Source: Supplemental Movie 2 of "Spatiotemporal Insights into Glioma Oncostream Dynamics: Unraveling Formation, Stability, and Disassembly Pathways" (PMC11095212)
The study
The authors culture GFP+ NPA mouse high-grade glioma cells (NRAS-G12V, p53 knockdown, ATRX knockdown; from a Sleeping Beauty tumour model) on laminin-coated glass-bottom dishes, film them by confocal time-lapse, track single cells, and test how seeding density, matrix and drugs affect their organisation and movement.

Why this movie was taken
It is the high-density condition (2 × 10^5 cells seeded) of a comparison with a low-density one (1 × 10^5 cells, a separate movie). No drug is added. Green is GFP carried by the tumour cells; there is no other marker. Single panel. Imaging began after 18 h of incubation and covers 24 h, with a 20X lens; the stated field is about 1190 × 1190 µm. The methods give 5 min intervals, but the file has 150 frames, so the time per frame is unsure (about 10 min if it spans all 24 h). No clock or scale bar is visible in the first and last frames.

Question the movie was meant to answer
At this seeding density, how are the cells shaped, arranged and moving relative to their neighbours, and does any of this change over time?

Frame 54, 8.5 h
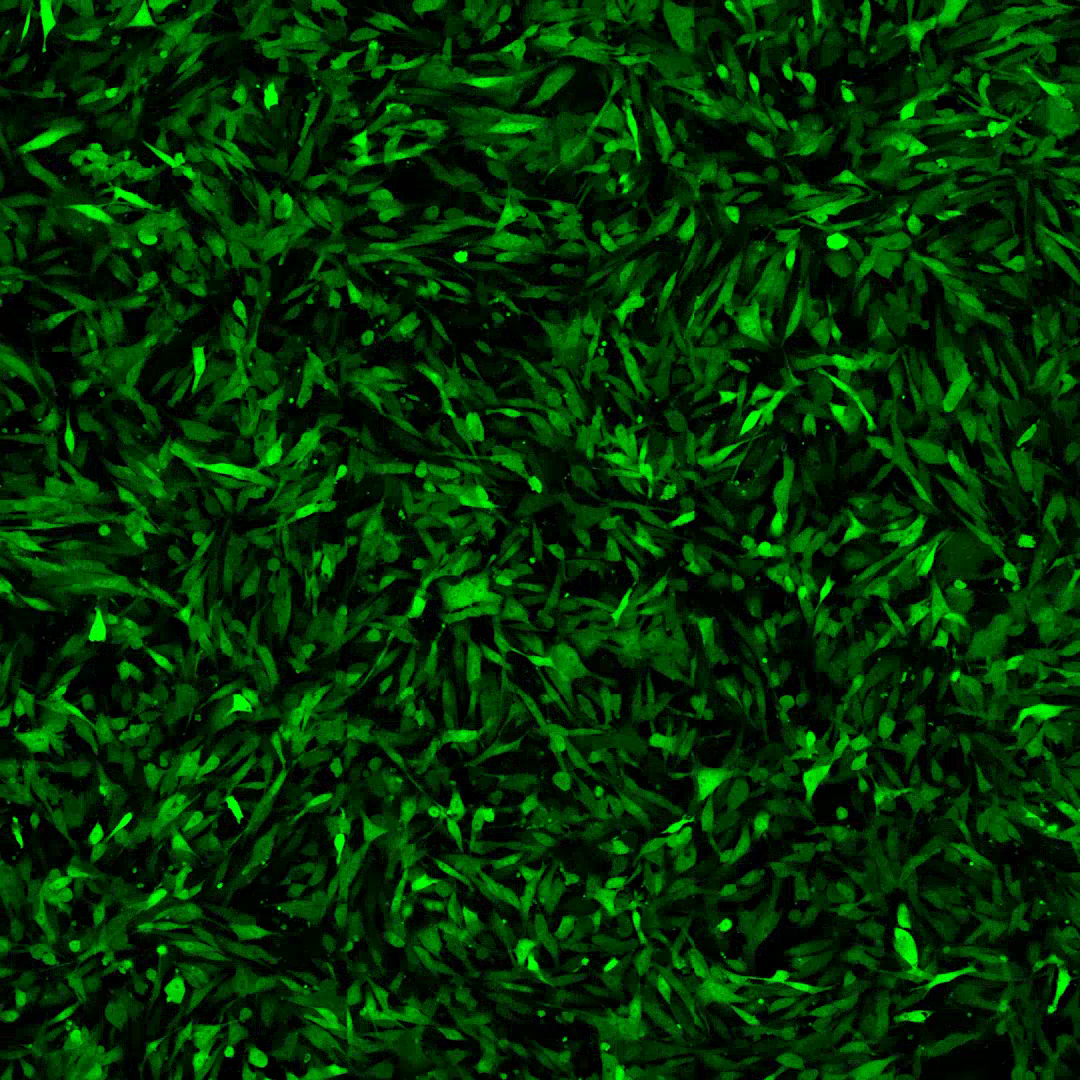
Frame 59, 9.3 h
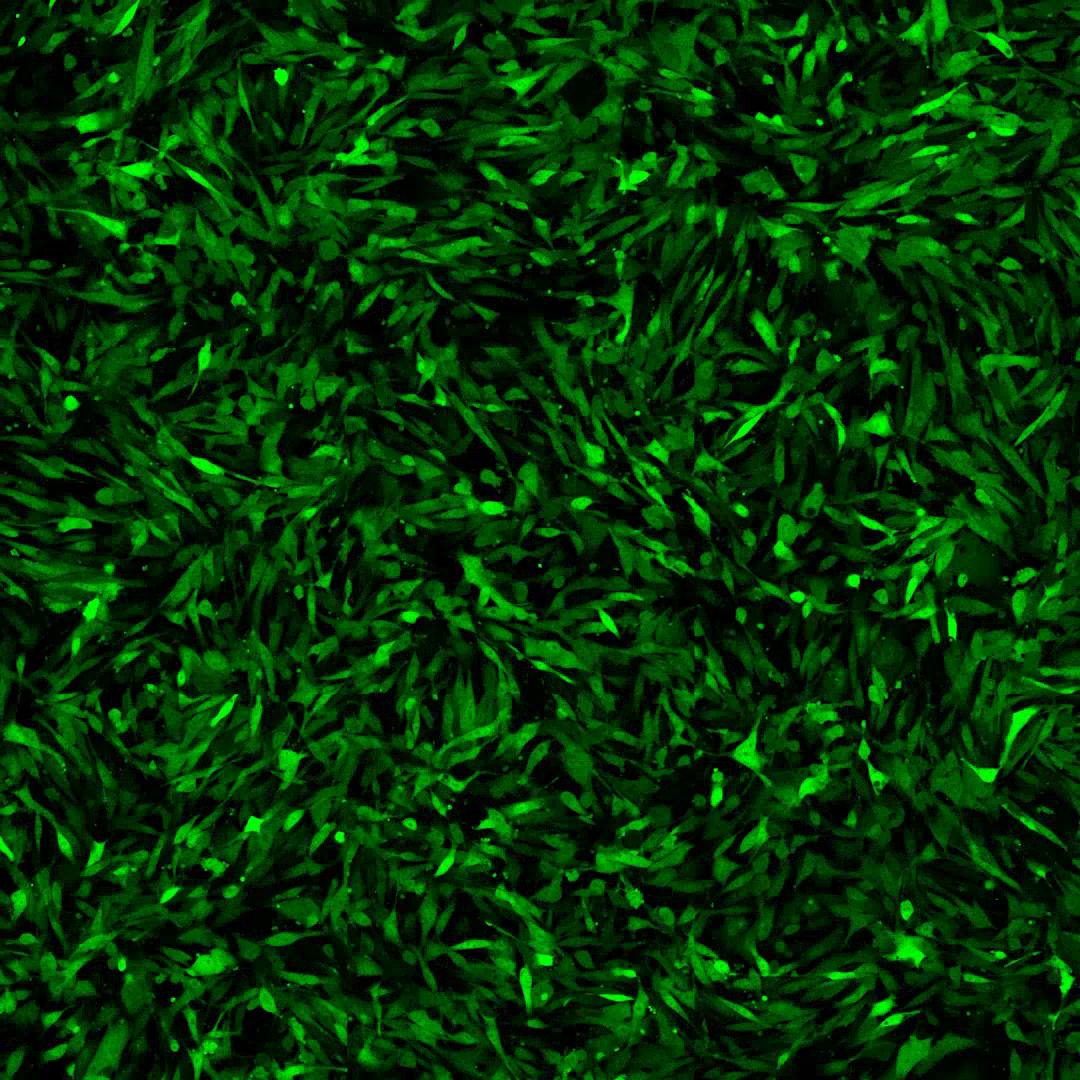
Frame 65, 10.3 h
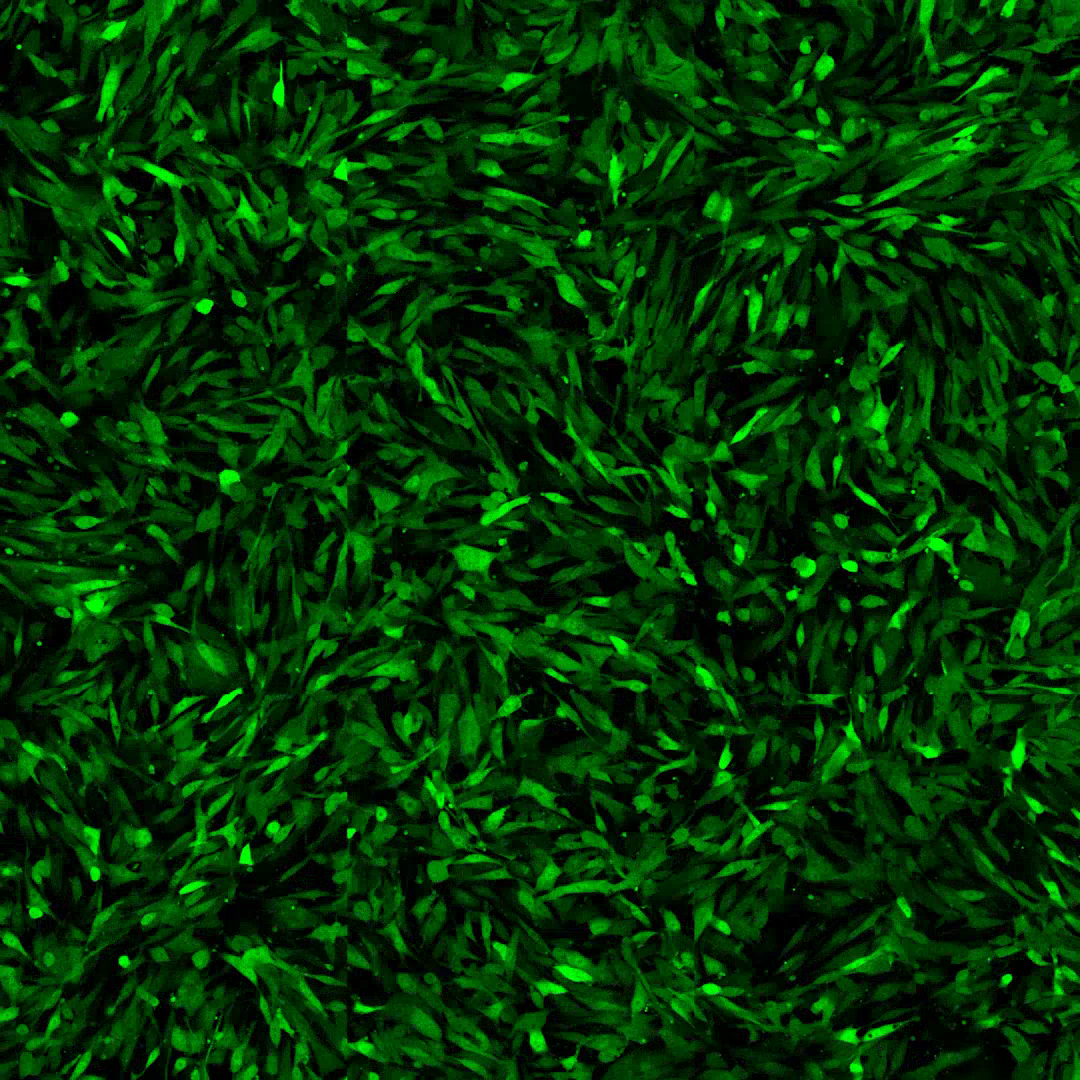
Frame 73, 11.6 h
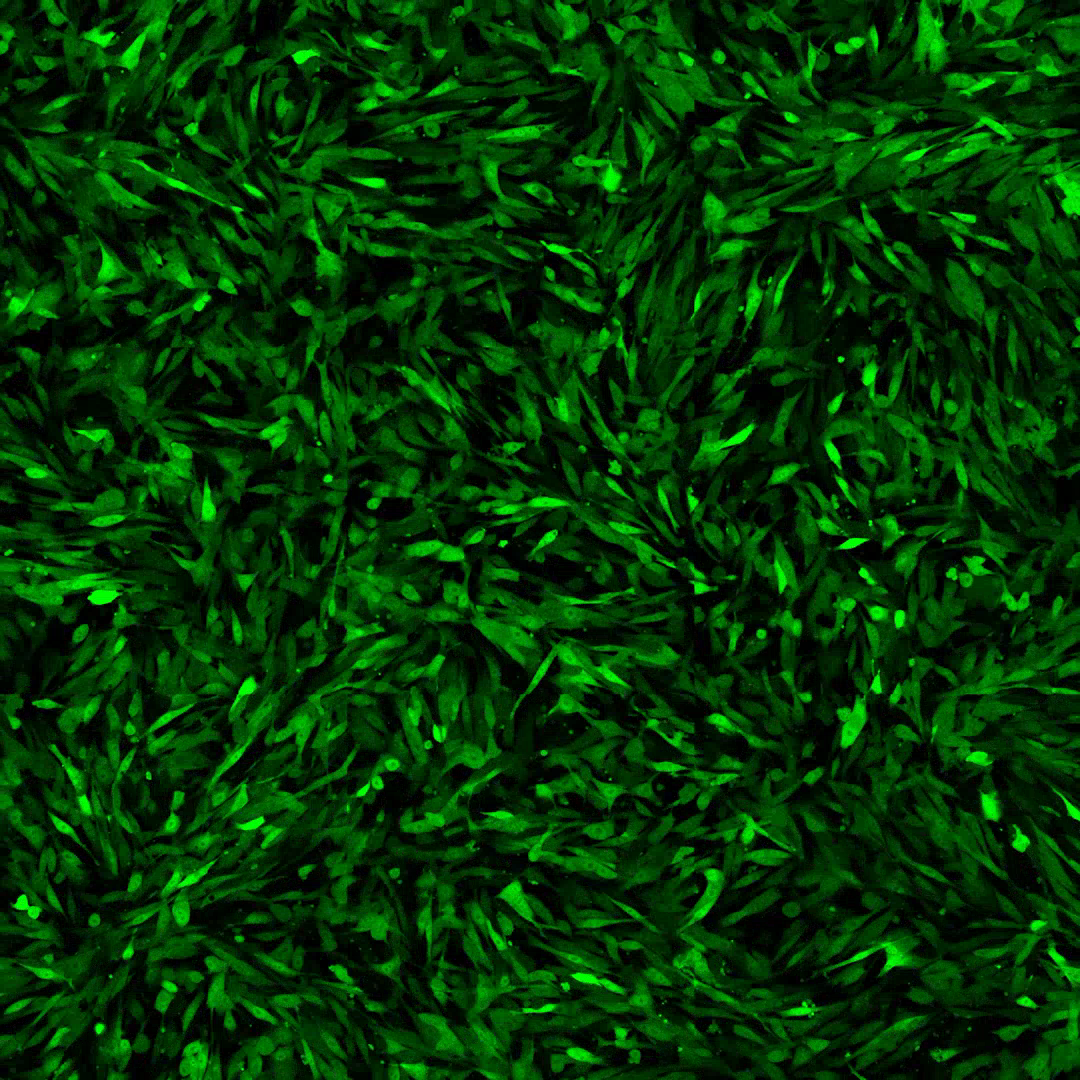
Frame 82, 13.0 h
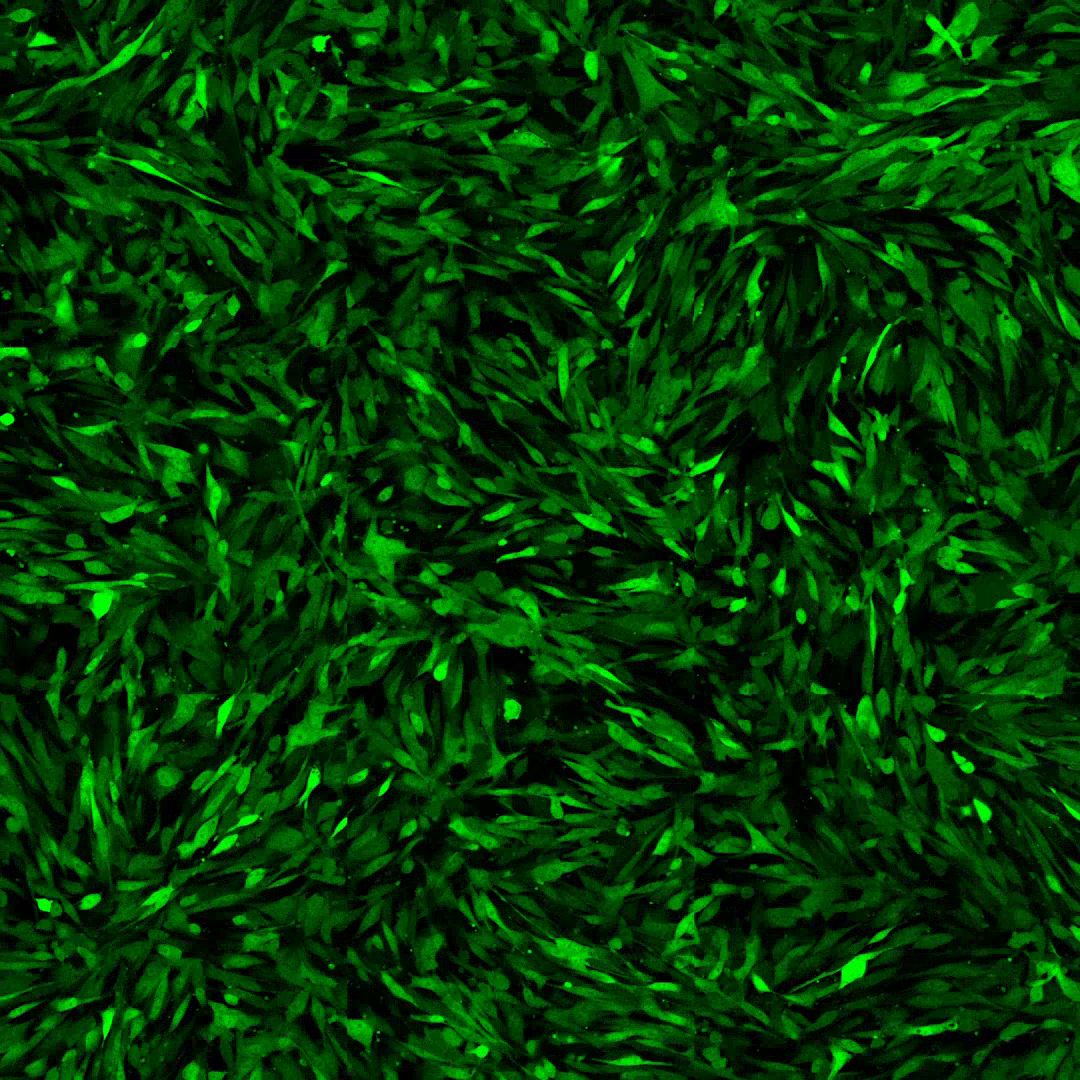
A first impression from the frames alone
The alignment pattern outlasts the cells that form it, as if the layer has a memory. Seen: before about 8 h, local order comes and goes within about an hour. From about 14 h the arch, its fan and the lower-left star hold position to the end, while individual bright cells still travel 50-90 µm and divide within them. Neighbours head both ways, so no one-way flow explains the stable map. Established: earlier glioma work describes aligned streams with two-way motion (PMC9232499), and crowded elongated cells can align by steric contact. Inference: besides steric locking, cells may leave oriented matrix or remodel the laminin, so that newcomers read an axis written by earlier cells. Early patches dissolve and late ones do not, which would fit memory building up over hours, but rising density could do the same.

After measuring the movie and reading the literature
Glioma alignment map stays while cells keep moving
In 2 of 2 untreated crowded glioma cultures that became ordered during filming, the large-scale map of cell directions became long-lived while cells kept moving along it; why it lasts was not tested, and crowding plus copying of neighbours could be enough.

What is missing comes first: no file allows the decisive test, removing the cells and reseeding the same dish, and no matrix stain exists. The cause of the stable map is therefore untested.

What is seen: early in this dense glioma culture the local axis loses most of its correlation within about one to two hours. Late, it keeps about 0.8 over four hours while the texture made by individual cells falls to 0.23 in two. Bright cells still move about 11 µm/h, mostly along the axis and in both senses. Drift, saturation and repeated frames do not explain this. Times assume 10 min per frame.

The reader overstates two points. The map is not fixed from 14 h: its correlation with the final map is 0.61 then and keeps rising; only the coarse layout has settled. And just 23 of 73 late tracks moved more than 50 µm, so the pattern outlasts local cell positions, not the cells.

The freeze appears in 2 of 2 untreated dense movies that ordered during filming, with a smaller gap from texture in Movie 3, and in 0 of 1 low-density movie. Movie 14 began ordered and stayed so. Collagenase erased the map, but the cells also rounded, so it cannot separate matrix from shape.

A simulation of reversing, dividing, neighbour-copying agents without memory matches the late persistence. It is sufficiency only: noise was imposed, the early curve was missed, and 6 of 12 later runs fell short of the late plateau. The direct history test does not decide. Past axis adds 0.002-0.003 in this movie, 0.006-0.020 in Movie 3 and 0.005-0.013 in the low-density dish that never freezes, against at most 0.0015 in memory-free and about 0.012 in memory simulations. Memory is neither shown nor excluded.

One loose end: frame 1 already correlates with the final map in both dense fields (0.18 and 0.23). Neither the memory-free nor the memory runs of a check gave this. A coating bias or amplified chance order could.

The source paper reports slowing, swarm-to-stream change, laminin dependence and collagenase loss, but, in what I read, not map lifetime against turnover. A glioma preprint reports rising order and stable or annihilating defects, and history-dependent freezing is proposed for myoblasts. This is a measured new case of a known kind.

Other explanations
1. Oriented matrix or remodelled laminin as the necessary holder of the axis: about 0.17; a contribution is not excluded. For: laminin dependence; collagenase loses the map; strong-memory runs (3 of 3) give late 24-frame values of 0.83-0.84. History test, gain in R2 from the past axis: main 0.002-0.003, low density 0.005-0.013, Movie 3 0.006-0.020; simulations without memory 0.0000-0.0015, with memory -up to 0.0117-0.0126 in mid-phase and 0.0007-0.0042 late. Thus the main movie is near baseline, but Movie 3 reaches the memory range. As the never-freezing low-density dish gives similar gains, measurement noise can produce them; the test does not discriminate. The memory models in a check fitted worse (0.209 against 0.114) but were run on different range and noise settings, so that is no evidence against memory.
2. Pure slowing: about 0.07. Against: persistence rises 0.36 to 0.84 at equal texture turnover.
3. Coating streak, scratch or optical bias for the whole pattern: about 0.04. Against: maps of the two other fields tested do not match this one (-0.07 to 0.02) and there is no drift. Possible for the weak early seed.
4. Collagenase loss as proof of matrix memory: not valid, cells round up and coherence falls from 0.32 to 0.22.

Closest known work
Nearest, PMC12247727 (opened): 2D glioma culture; over 36-48 h nematic order rises, defect density falls, defect pairs annihilate or remain stable. Same phenomenon. Left as new here: only the measured gap between axis lifetime and texture turnover, and the weak early seed.
PMC10019763 (opened): C2C12 myoblasts; some +1/2 defects are stationary, secreted laminin follows cell orientation, and a "history-dependent freeze" by coating remodelling is proposed. The memory hypothesis is thus already in print in another cell type.
Abstract only: PMC6816557 (matrix feedback model), PMC7244185 (elongated glioma agents form streams), PMC9232499 (oncostreams and COL1A1). PMC5576822 is cited for history-dependent freezing but could not be opened.

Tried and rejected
Reversion after a local turn: 4-6 degrees in the main movie, 7-9 in Movie 3, 2-5 at low density; memory-free simulations 1-9, memory 0-12, so not diagnostic. Nearest-match defect displacement is unreliable when few defects remain (jumps of 100-187 µm). The 3 h displacement samples are small (12-22 per window). First orientation script gave no output and was rerun. First simulations moved too little (25 µm in 8 h).

